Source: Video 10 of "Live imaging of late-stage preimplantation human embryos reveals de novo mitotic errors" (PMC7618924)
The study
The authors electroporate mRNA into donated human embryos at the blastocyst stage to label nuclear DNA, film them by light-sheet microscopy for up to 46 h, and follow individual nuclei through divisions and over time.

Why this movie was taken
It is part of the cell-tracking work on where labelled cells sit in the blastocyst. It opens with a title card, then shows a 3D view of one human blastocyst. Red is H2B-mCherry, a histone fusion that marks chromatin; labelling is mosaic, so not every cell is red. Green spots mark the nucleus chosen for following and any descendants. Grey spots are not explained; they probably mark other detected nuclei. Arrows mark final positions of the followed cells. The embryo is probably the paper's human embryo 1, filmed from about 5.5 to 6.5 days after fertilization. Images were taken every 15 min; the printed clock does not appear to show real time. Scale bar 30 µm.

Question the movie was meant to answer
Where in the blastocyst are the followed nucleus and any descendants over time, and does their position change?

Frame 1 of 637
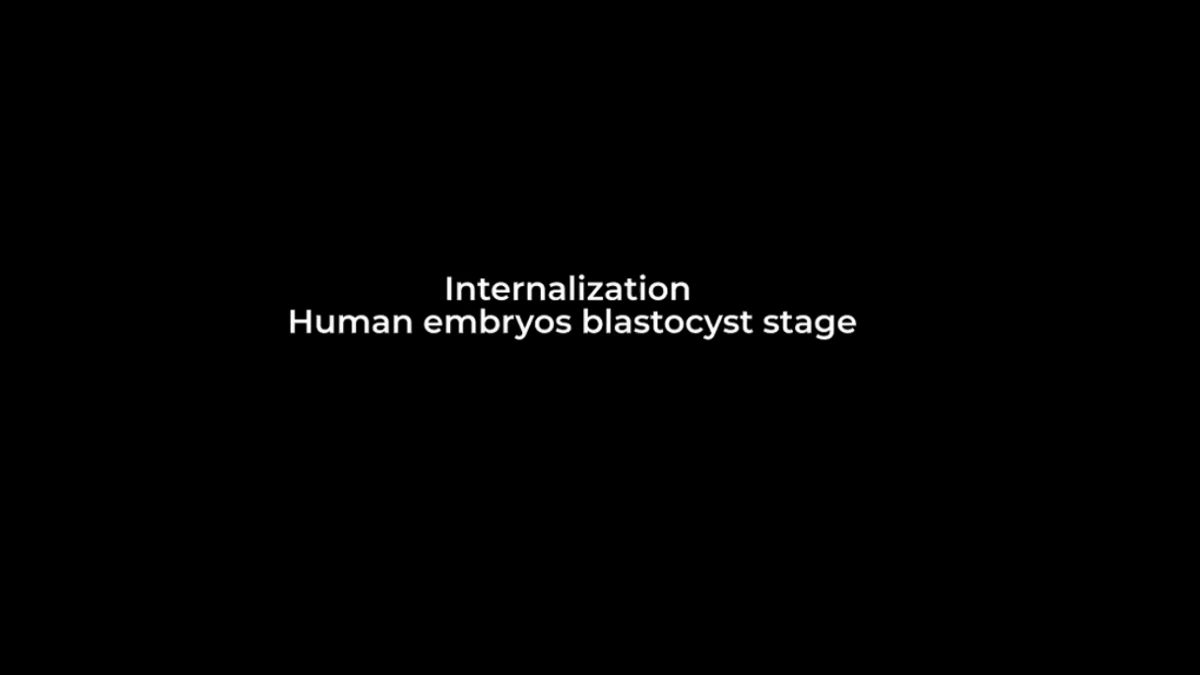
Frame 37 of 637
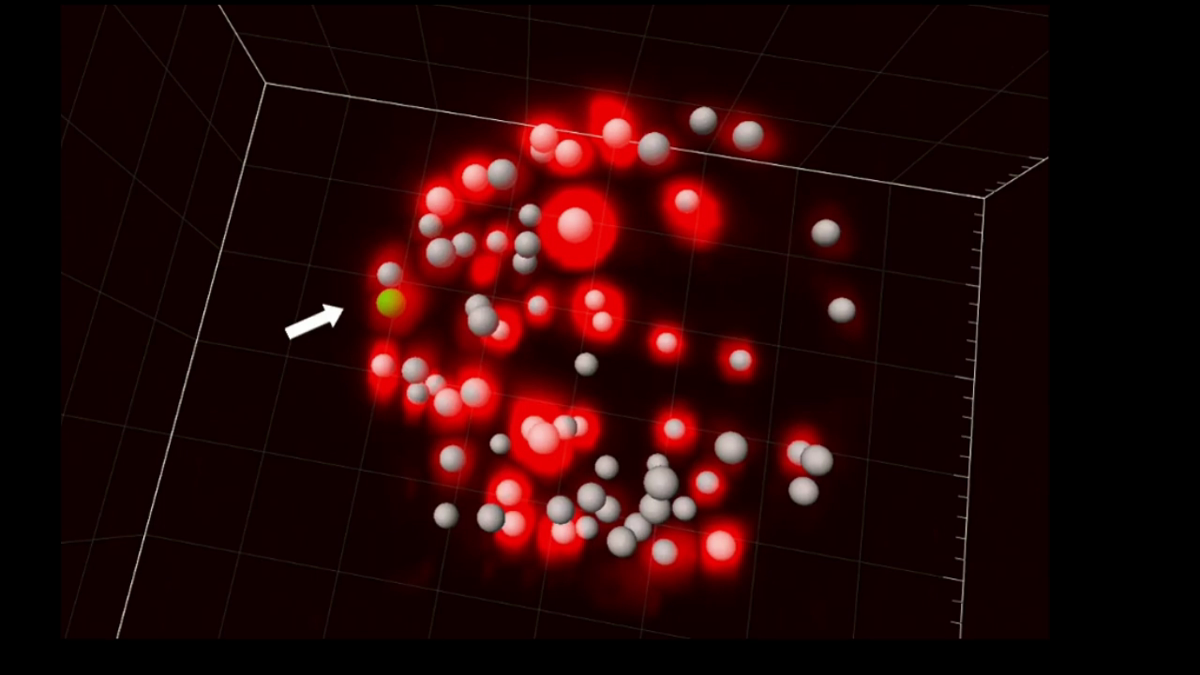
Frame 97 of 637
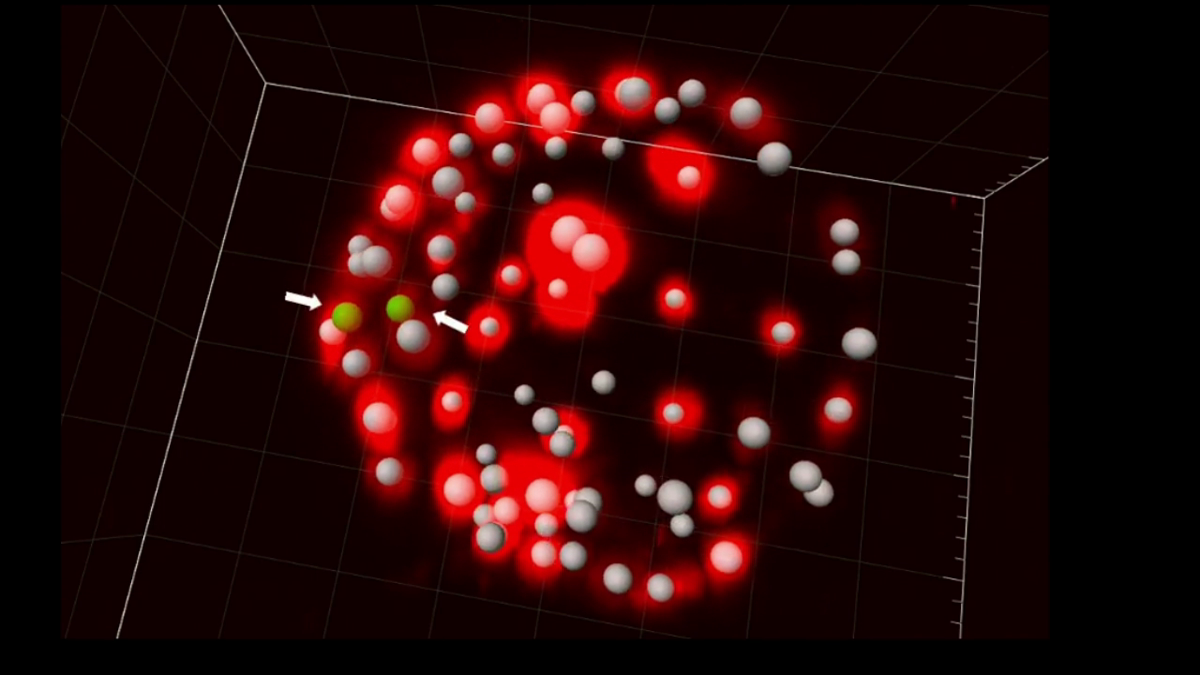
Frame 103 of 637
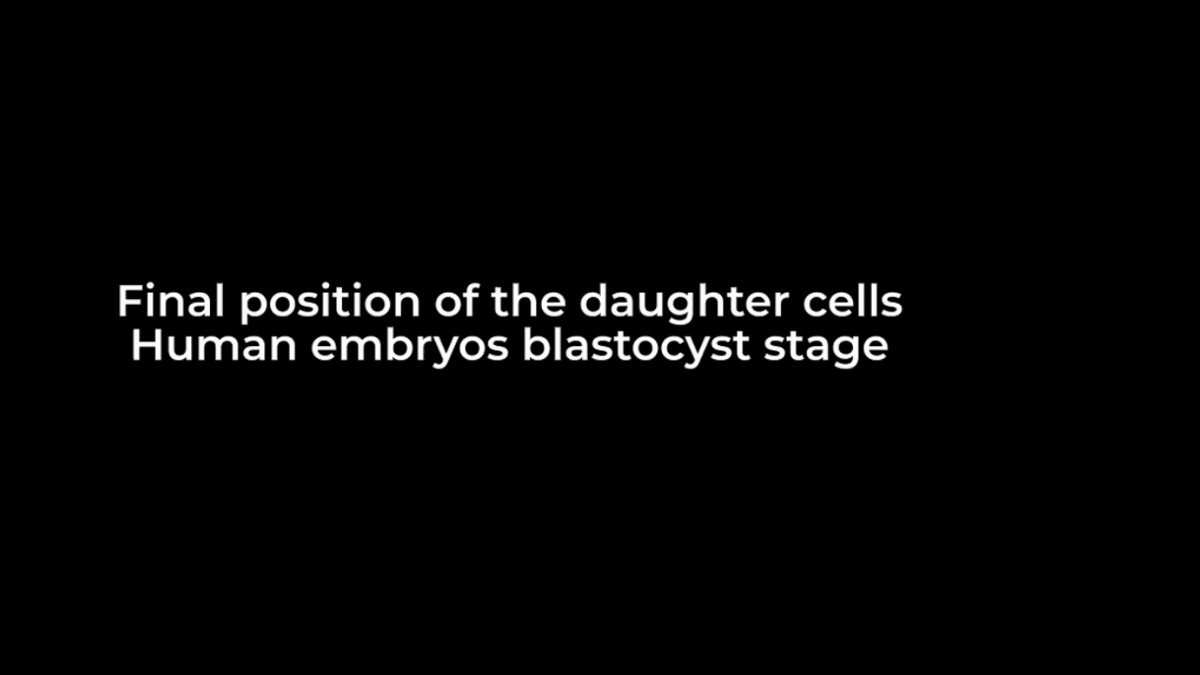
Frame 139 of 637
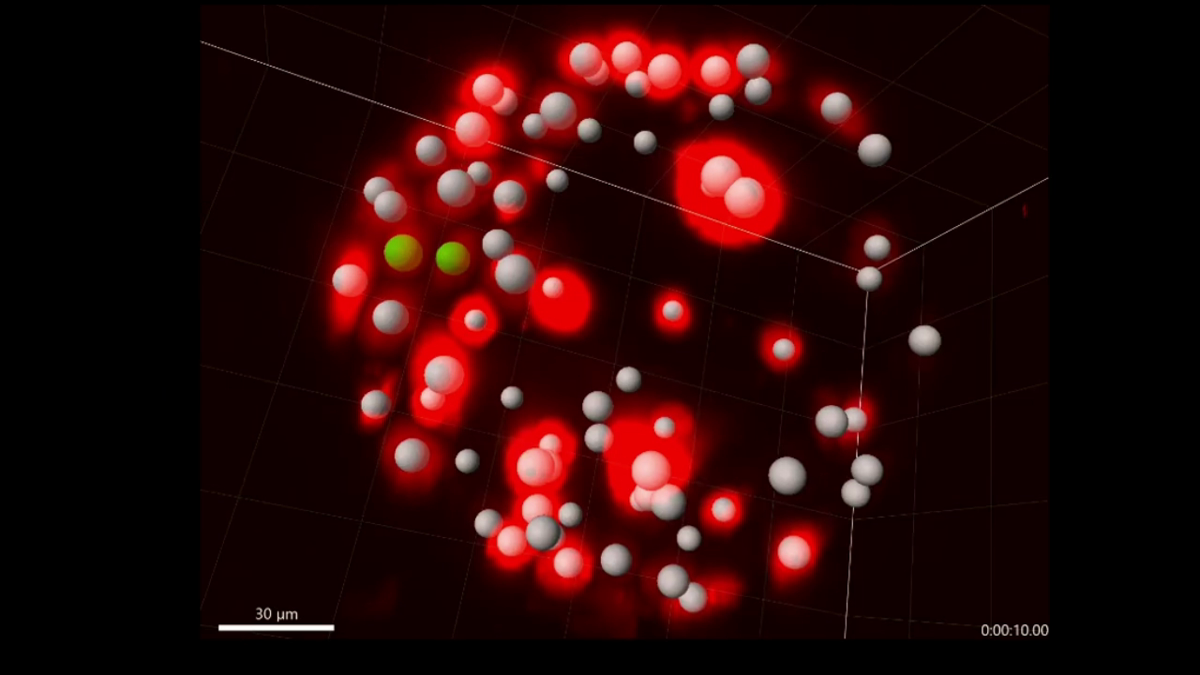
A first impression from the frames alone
After the inward step, the outer sister slides along the wall until she lies over the inner one. Seen: at frame 73 the sisters' axis is oblique, with a large offset along the rim. By frame 91 that offset has nearly gone and the pair points mostly inward. The outer daughter shifts along the rim by several micrometres while the inner one drifts the opposite way, and wall nuclei beside them shift much less. This second movement is not in the notes. Inference: the outer sister, or the wall with her, may close over the exit site, or a remaining midbody bridge may draw the sisters into line. It would make internalization a two-step event: ingression, then resealing.

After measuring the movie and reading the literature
Outer sister nucleus shifts over its inner sister
In one human embryo, about an hour after a dividing surface cell appears to send one daughter inwards, the other daughter's tracked nucleus shifts roughly 7 to 9 micrometres along the surface until it lies nearly over its sister, but this is one event, the tracks are uncertain there, and nothing shows that the wall reseals.

What could not be tested comes first. This is one pair of sisters in one embryo (1 of 1), only chromatin is labelled, the raw stacks were not available here, and the one figure that shows the event could not be opened. Resealing or a midbody pull is therefore untested.

A surface cell of a human blastocyst divides; one daughter appears inside, the other stays out. The first reader saw the outer daughter then slide until it covered its sister. The movement is there. Between frames 73 and 97 the projected sister axis falls from 48 to 8 degrees, mostly in one step, 87 to 91, with small reversals before and after. The outer sister moves (-27,-27) px; four wall nuclei average (-11,+5), and two above, read by eye, about (-10,-14), so part but not all is shared. I rebuilt the last time point in 3D from the turntable, matched it to Supplementary Video 11 (53 of 74 nuclei) and triangulated both sisters. The axis turns from about 38 to 18 degrees from the inward normal and the lateral offset drops from about 12 to 4 um; the outer nucleus moves 7 to 9 um tangentially and hardly radially. The turntable alone gives a final 27 degrees: nearly, not exactly, above. Video 7 shows the same label sliding over several frames.

Against a special second step: about one nucleus in ten moves as far in that interval, on noisy links, and the sister's own earlier steps reach 15 px against 21. The outer nucleus was already in the outer layer. The two views disagree most at frames 67-87. By Video 7 frame 841 the shift has partly gone back.

The track needs care. The outer sister overlaps other labelled nuclei in the critical frames. The inward step just before may include an exchange of labels: an indigo nucleus lies close to where the inner sister's label lands one frame later, then reappears towards the sister's old place, and in Video 10 an interior grey sphere is gone when the green one appears nearby. The raw nucleus does leave the rim, so ingression may be real; my 3D test was inconclusive.

The paper reports the inward move and says no further change of position was seen. Mouse studies report internalization with one outer and one inner daughter and inward movement after division. I read this as resettling after mitosis (about 55%, inferred): a measured, probably ordinary rearrangement.

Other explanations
1. Label or segmentation error contributes materially (about 30%). FOR: the outer sister overlaps pink- and magenta-labelled nuclei in projection; at Video 7 frames 761-791 its outline lies on the edge of a brighter nucleus, at 801-821 on a dimmer one; the two views disagree most at frames 67-87. The preceding inward step is also suspect: at Video 7 frame 751 an indigo-labelled nucleus lies at (176,173), close to where the inner sister's label appears at 761 (181,176), and indigo next appears at (182,185), towards the sister's old place (182,192); in Video 10 a grey interior sphere near (442,281) at frame 67 is gone at 73, when the green one appears at (415,293). At frame 841 a colour match to the inner sister's label falls on a small bright body, a possible later label jump or similar colour. A swap is possible, not proved; triangulating the candidates was inconclusive. AGAINST: the elongated raw nucleus does leave the rim between 751 and 761; the outer label moves over several consecutive frames; both views agree at the end.
2. Active closure over the exit site, or a midbody bridge (about 10%). FOR: separation falls from 19 to 14 um as the pair aligns. AGAINST or untested: no junction or midbody label; the outer nucleus was already in the outer layer (62-64 um from the centre) throughout; no convergence of neighbours was demonstrated.
3. Embryo rotation or wall drift (about 5%). FOR: the two nuclei above move partly the same way. AGAINST: the shift survives local and 3D drift correction.

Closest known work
Nearest opened: PMC7618924 (source, passages): same cell and event; reports the inward move, not the later shift of the outer sister. What is left as new is only the measured realignment of this one pair.
PMC13641924 (opened, passages): mouse blastocyst light-sheet imaging of internalization by asymmetric division or apical constriction, in control and Tead4-knockdown clones, with one outer and one inner daughter; no sister realignment in the passages read.
PMC4034423 (opened, passages): mouse 8-32 cell; inside cells increase by movement, and division angle matters less than position; earlier stage, no capping by the outer sister in the passages read.
PMC6892278 (opened, passages): mouse division angle taken just after division; no later realignment in the passages read.
PMC12324399 (abstract only): daughters reinsert basally after mitosis and neighbours reorganize, vertex model and intestinal organoids; similar resettling, different tissue.
Searches 25-27, 29, 30, 39 found no report of an outer sister covering an exit site in human blastocysts; the search reads titles and abstracts only.

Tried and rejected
Embryo rotation/drift alone: rejected, shift survives local and 3D correction. Perspective illusion: rejected, turntable reconstruction plus second view give the same trend. Steady sliding in Video 10: rejected, mainly one step 87-91 with small reversals, though Video 7 spreads it over several frames. Mirror depth solution: rejected by fit. Outer sister segmented in Video 11 by blue level: contaminated by occlusion; replaced by circle fits in Video 7, carried to Video 11 by a hand-read scale, which adds a few px error. Automatic Video 7 to Video 11 affine failed its own check (pink at 433,435, not 464,484) and was discarded. Automatic following of the two upper wall nuclei failed (both ended on one sphere); read by eye instead. Halo brightness under spheres did not settle identity.

